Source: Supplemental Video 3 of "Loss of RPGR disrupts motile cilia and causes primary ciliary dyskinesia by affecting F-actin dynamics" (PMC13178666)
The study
The authors use airway cells from patients with RPGR variants, and human nasal or bronchial cells in which RPGR was knocked out with CRISPR, to ask what RPGR does in multiciliated cells. The basal cells are grown and differentiated on filters at an air-liquid interface, giving a cell layer with motile cilia.

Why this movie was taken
It is the bead propelling experiment, an in vitro test of mucociliary clearance. Two grey-scale panels are shown side by side: left, labelled Control; right, labelled RPGR KO (CRISPR knockout cells). The bright spots are fluorescent beads used as tracers on the cultures; the cells and cilia are not said to be labelled here. Whether this culture is nasal or bronchial, its age, the frame interval, the playback speed and the scale are not stated, and no clock or scale bar is visible in the frames supplied.

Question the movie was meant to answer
How do beads move over control and RPGR KO cultures, and does their movement differ between the two?

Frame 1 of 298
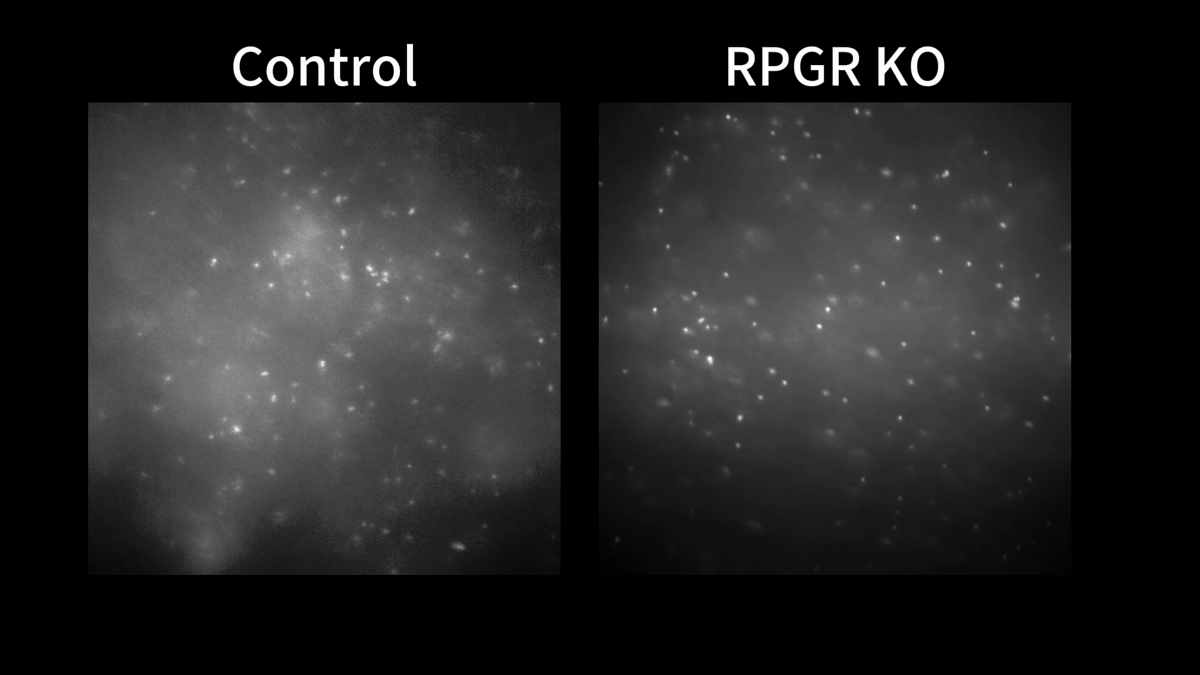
Each culture is a sheet of airway epithelium whose multiciliated cells normally carry hundreds of motile cilia apiece. In healthy airway, dynein motors bend each cilium through a fast power stroke and a slower recovery stroke. Cilia on one cell, and on its neighbours, beat along a shared axis in coordinated waves, so the liquid and mucus above them move in one direction and carry trapped particles away. That transport depends on how many cilia there are, how long they are, how well they beat and how well they are aligned. RPGR is best known as a protein of the ciliary base, at the transition zone, and its loss damages photoreceptors; some patients also have airway disease. Here the beads stand in for inhaled particles, so their paths report the net flow that the unlabelled cilia produce, not the beat itself.

At this moment both surfaces carry scattered beads, single and in small clusters. Some are sharp and others hazy, so they probably lie at different heights in the surface liquid or on an uneven sheet. A few control beads look elongated, which could be motion during the exposure or touching pairs. One frame cannot show flow, so neither culture can yet be called transporting or stalled.

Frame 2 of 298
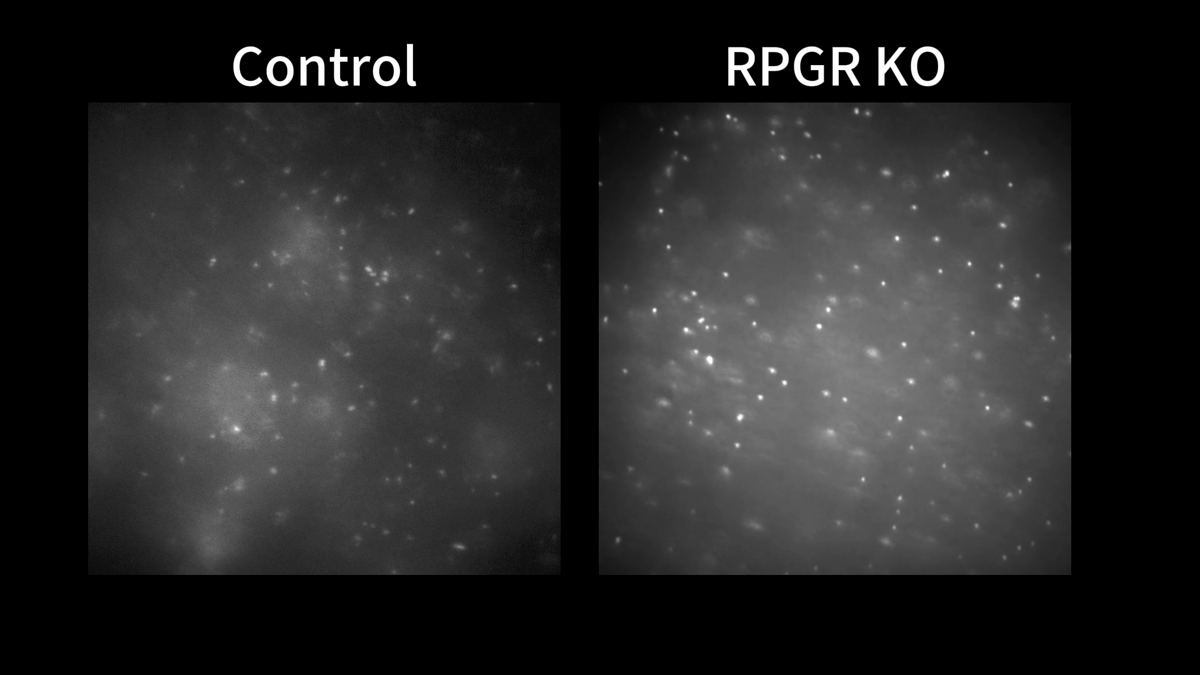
Neither epithelium has carried its in-focus beads any clear distance over this single step. In both cultures the same singles and clusters stay in nearly the same arrangement, including the close pair near the centre of the knockout sheet. These beads could be held in mucus or against the cell surface, or the interval may simply be too short for transport to show. A beating cilium could also rock a trapped bead without carrying it away, so lack of travel does not mean lack of beat.

The elongated control bead near the lower edge keeps its place and shape, so the earlier idea of motion blur now fits steady drift less well; a touching pair or rocking in place remains possible. Faint oblique streaks over the knockout culture hold the same pattern across the step, so they are probably surface texture or strands in the mucus rather than the trails of beads sweeping past above. The knockout panel's brightening and the control's dimming are probably illumination or exposure changes, not extra beads arriving or leaving.

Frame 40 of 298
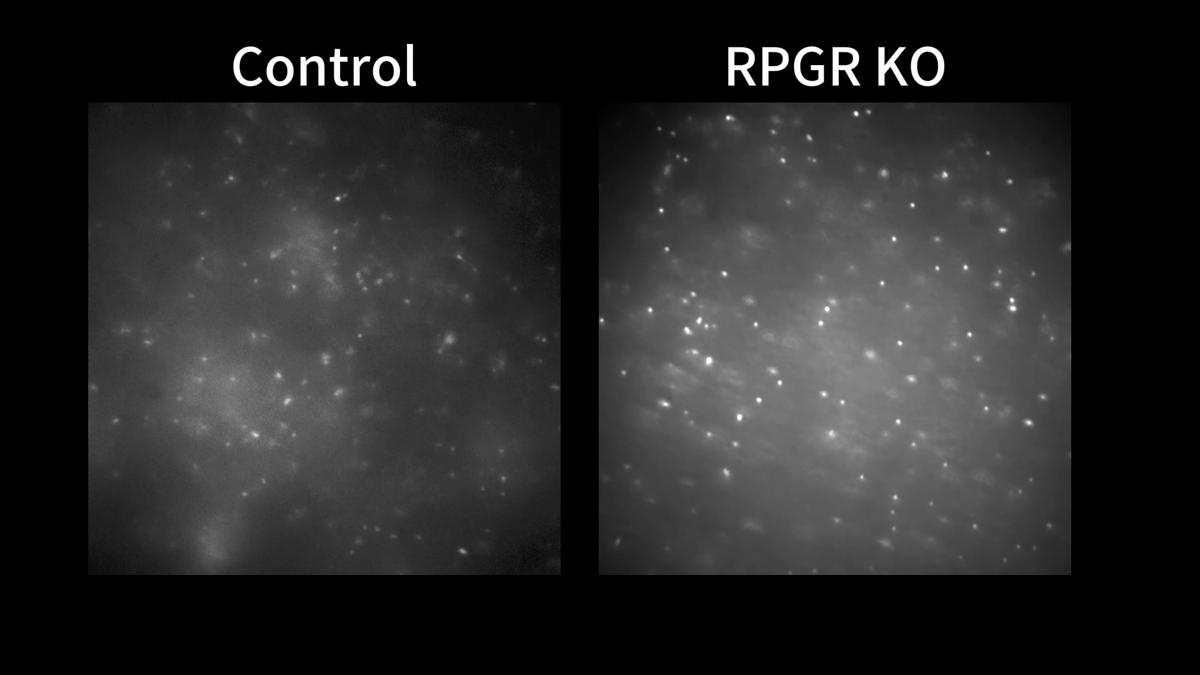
The control epithelium is now moving its surface layer, whereas the knockout has barely shifted its beads. On the control sheet, beads in the upper cluster creep steadily toward the panel's left edge, those below the centre go the opposite way, and one on the left side descends. Together these paths suggest a slow counterclockwise swirl, though not every bead travels. Opposed directions argue against stage drift or diffusion and for flow driven by beating cilia. Cultured airway sheets often form such local whirls, probably because neighbouring cells align their beat without a tissue-wide axis.

The knockout beads, including the central pair, keep nearly the same arrangement; many share a tiny shift the same way, which could be sheet or stage drift or very weak flow. Poor propulsion would fit, but so would beads stuck in mucus, and neither cilia number nor beat is visible.

For the control, the earlier lack of travel mostly reflected the short interval.

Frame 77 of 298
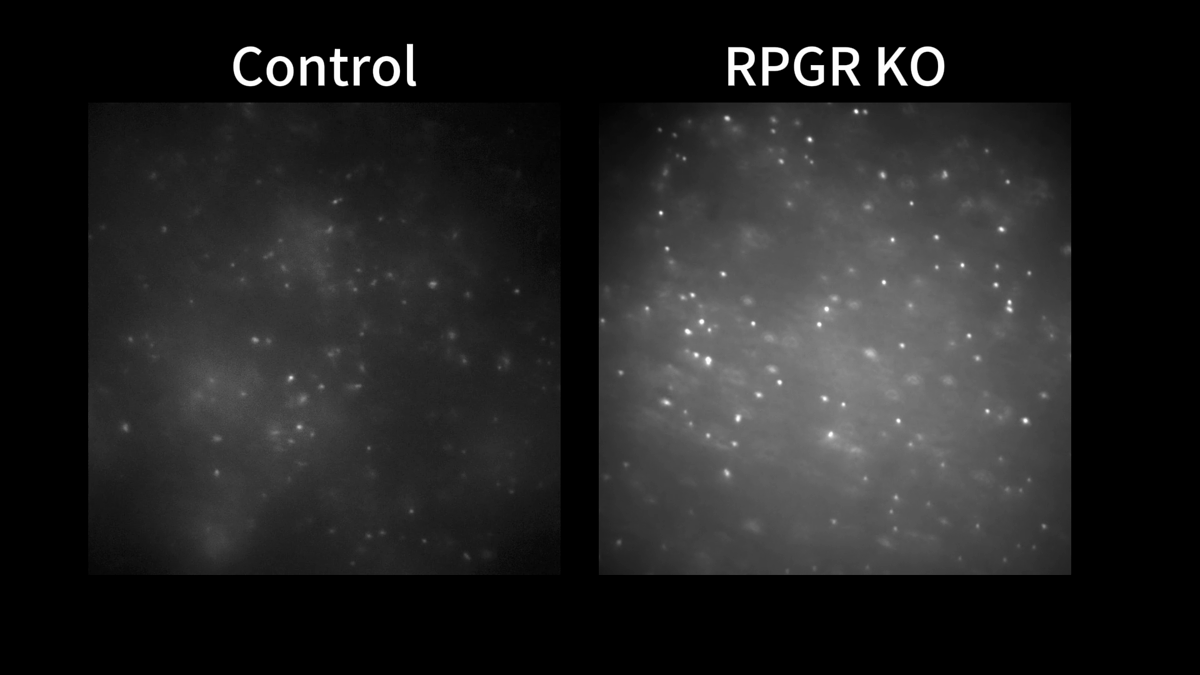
The control epithelium keeps its surface layer circulating. Each small step is jittery, but over tens of frames the beads progress steadily: those in the upper cluster edge leftward, two on the left descend, and those below the centre travel rightward, while a pair between these streams hardly moves. A nearly still hub is what rotation predicts, so the pair strengthens the swirl reading. A few beads just right of the centre also bend slowly upward, as a rising side would, but further right there is no clear rise. Ciliated cells around the hub are probably beating along a curving axis and dragging mucus or liquid round together, a local circuit that would not by itself clear particles.

The knockout epithelium still produces little net transport: its central pair and most neighbours stay put or shift slightly. These shifts point different ways even between near neighbours, which fits neither uniform stage drift nor a shared local flow; beads jostled independently, by heat or by uncoordinated cilia, would look like this. Sparse, short, weakly beating or misaligned cilia could each leave the layer undriven, as could beads held in mucus.

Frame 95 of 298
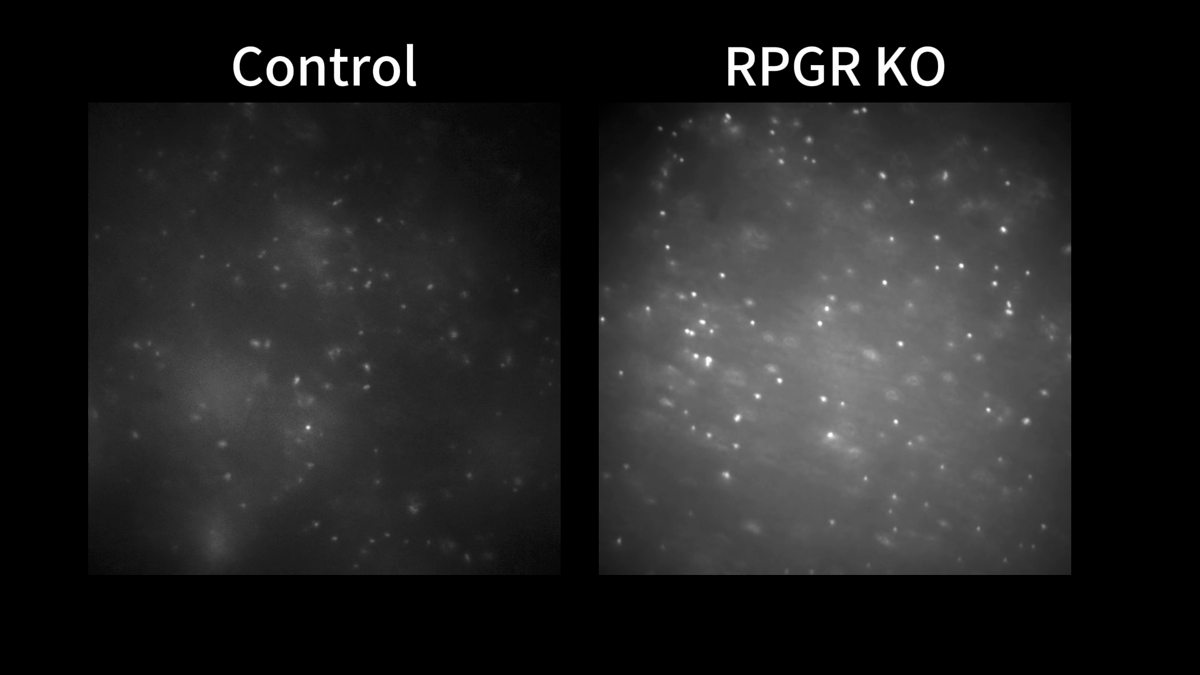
The control epithelium keeps its surface layer turning, and the layer now shows a speed pattern that fits rotation. Upper-cluster beads still slip leftward, left-side beads head down and rightward, and lower beads run rightward at an even pace. The bead displacements are largest well below the hub, smaller nearer it, and only slight for the central pair. That gradient is probably mucus or liquid turning as a partly connected layer, driven by many cilia beating in a locally ordered way. Some upper beads stay fixed, so parts of the surface hold them or sit outside the flow. The right side shows no clear upward return, so a closed circuit is still unproven.

The knockout epithelium moves its sharp beads hardly at all: the central pair is almost unchanged, and other shifts are tiny and mixed in direction. One lower-left bead blurs in place, probably shifting height. Weak or disordered beating and mucus trapping remain indistinguishable here.

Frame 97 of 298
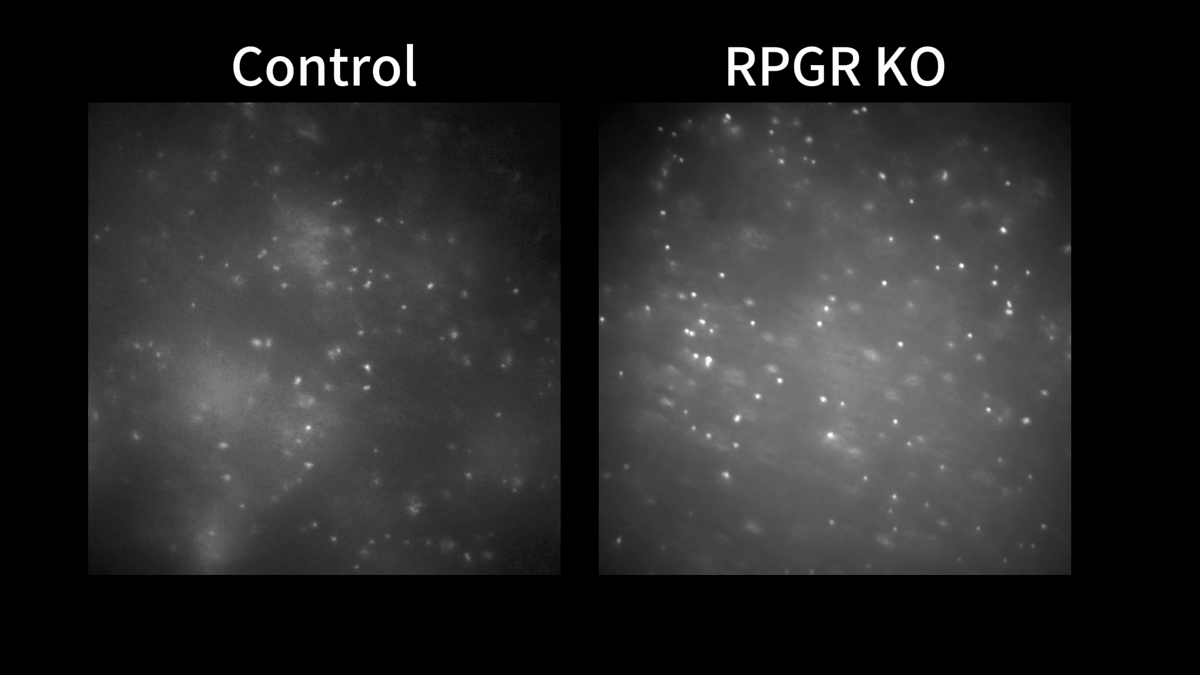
Neither epithelium transports its beads measurably over this two-frame step, which is too short for the slow control swirl to show. On the control sheet, the hub pair and upper cluster hold their arrangement, and one or two left-side beads sit marginally lower, as the descending limb of the swirl would predict. Several lower beads sit very slightly leftward, against their earlier rightward travel. These shifts are barely above jitter, so they do not show a reversal; cilia may be rocking mucus-held beads back and forth while carrying them slowly onward. The earlier claim of an even pace therefore holds only over longer intervals.

The knockout epithelium likewise keeps its central pair and neighbours almost fixed, so this interval cannot separate the two cultures; the contrast still rests on the longer spans. The brighter control haze is probably an illumination or exposure change, since it comes without new beads.

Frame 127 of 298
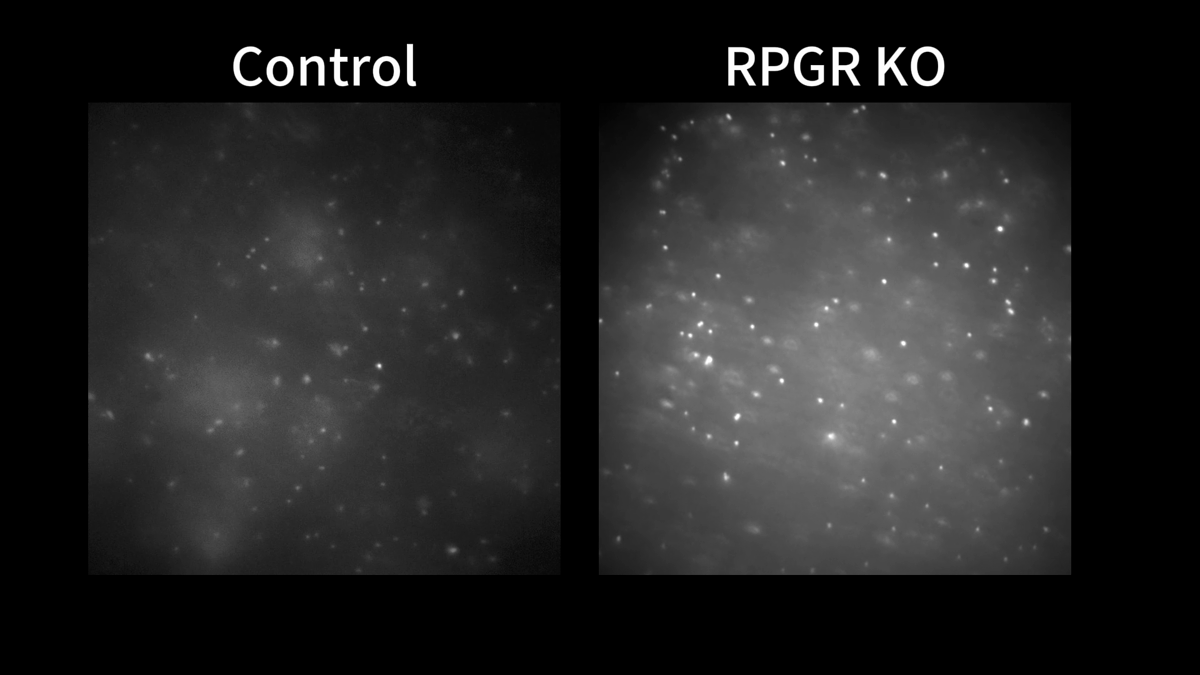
The control epithelium keeps turning its surface layer. Upper-cluster beads slide left together, left-side beads sink, and beads below the centre run right at an even pace, so the slight leftward shift at frame 97 was not a reversal. The pair I called the hub also creeps right, which puts the swirl's centre a little above it. Rightward travel grows from that centre into the lower stream, as expected if many cilia drag mucus or liquid round as one partly connected layer. The beads just right of the centre drift upward as they move right, so the upper edge of the lower stream bends toward a return limb. Beads at the lower right instead run on to the right, so much of that stream leaves this field rather than turning back.

The knockout epithelium still gives its beads only short shifts, well below control travel and with no shared path. Some near neighbours, including two in the upper right, separate slightly, so a single rigid mucus sheet fits poorly. Neighbours agree in direction no more than chance would give, so beads jostled independently explain this at least as well as weak, discordant ciliary drive.

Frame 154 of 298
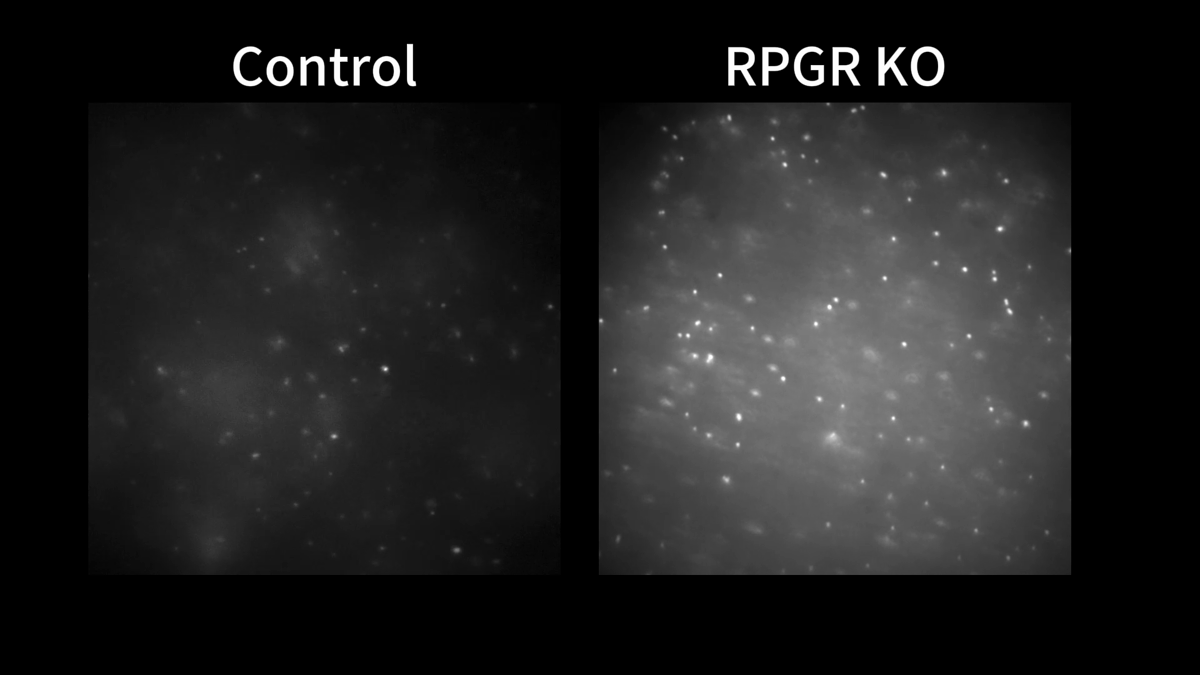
The control epithelium keeps circulating its surface layer, with no sign of slowing. Upper-cluster beads slip left as a group, the clearest left-side bead moves down and right together, and beads lower down travel mainly right. That intermediate diagonal is what a curved path predicts, so it strengthens the swirl, probably driven by ciliated cells whose beat axes turn gradually across the sheet. The central pair creeps right again, supporting a centre just above it. Most right-side beads level with that pair now drift slightly upward, a slow and weak return limb compared with the fast left side. One lower bead sharpens and brightens while the panel flickers dimmer, so it probably changes height as it is carried; fading of other beads need not mean they were cleared.

The knockout epithelium again holds its central pair nearly still. Other beads shift slightly in mixed directions, one upper bead rightward by about as much as the slower control beads. Among so many independently jostled beads the largest random shift would be about this size, so that bead is not evidence of residual drive, though weak drive cannot be excluded.

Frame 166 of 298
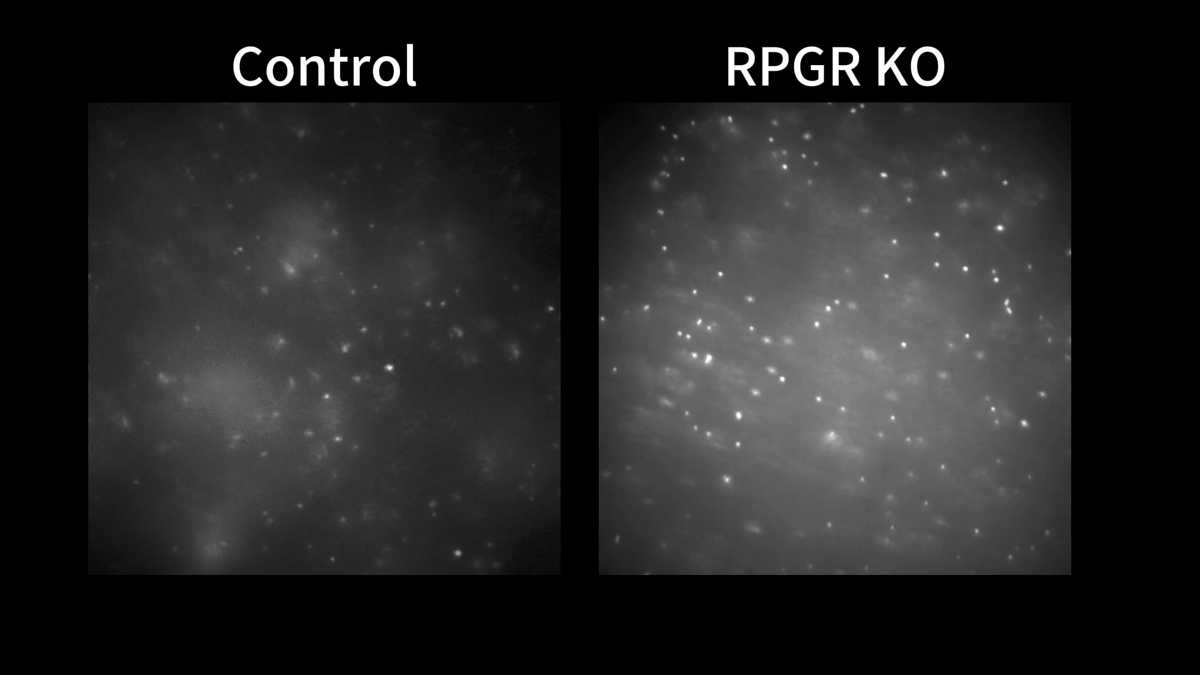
The control epithelium carries its surface layer along the same curved course without stalling. The left-side bead descends more than it moves right, lower beads travel mainly right, and several upper-cluster beads edge left. The central cluster barely shifts, and the bright bead to its right moves rightward with no upward movement clear of jitter, so the return limb remains unproven. Ciliated cells beating with locally ordered axes would explain this sustained drive.

The lower bead that had sharpened earlier now dims while still moving right, even as the panel brightens. It has probably left the focal plane again rather than been cleared, consistent with flow over an uneven sheet or some vertical movement in the layer.

The knockout epithelium still shows no organised transport: its central beads and their neighbours shift only slightly, in mixed directions. Over this short span those shifts are close to jitter, so they neither support residual ciliary drive nor rule out tethering in mucus.

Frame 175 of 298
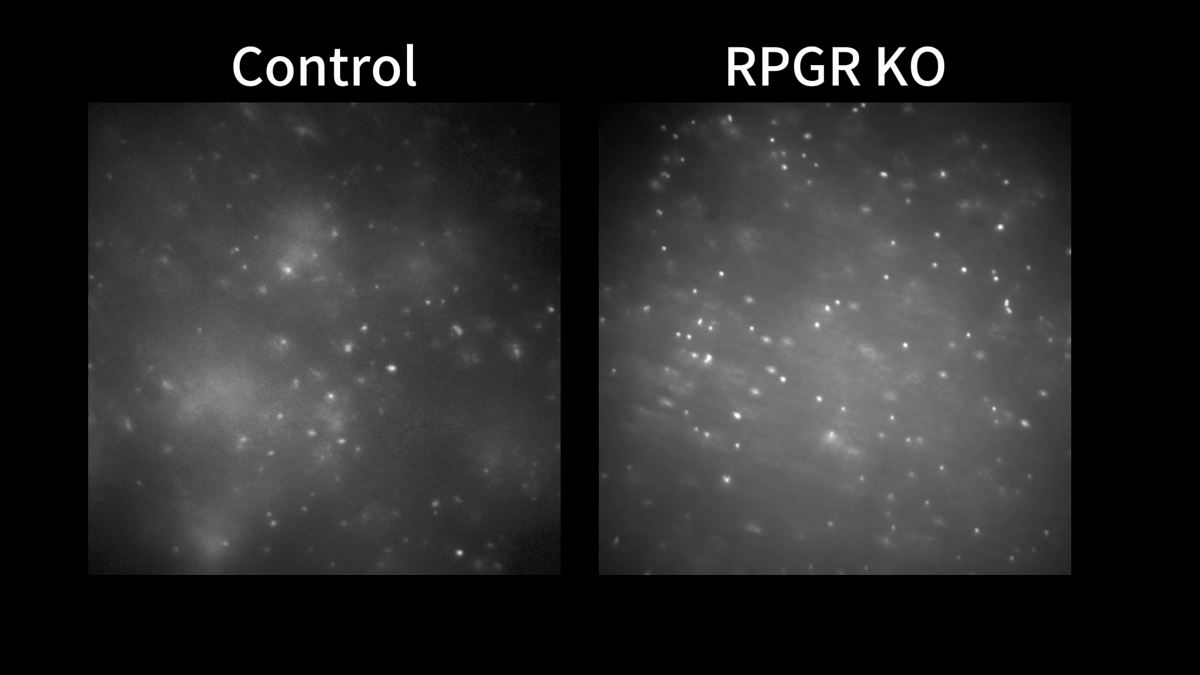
The control epithelium keeps driving its surface layer round, but unevenly. The left-side bead mostly descends, upper-left beads edge left, and the two brightest movers below left of the centre go furthest right. Beads nearer the middle and further right travel roughly half as far, and the right-hand beads barely move. Some beads lower still also lag those fast movers, so my earlier statement that rightward travel simply grows downward from the centre is too simple, and a rigidly turning mucus sheet fits less well. Ciliary drive is probably strongest in the lower-left region, though differences in bead height or mucus drag could give the same pattern. The return limb remains unseen.

One lower control bead sharpens as it moves right, more than the panel's flicker explains, so it has probably risen or sunk into focus.

The knockout epithelium still produces no shared transport: its central beads hold position, while neighbours shift slightly left or right. Weak, disordered drive and tethering both remain possible.

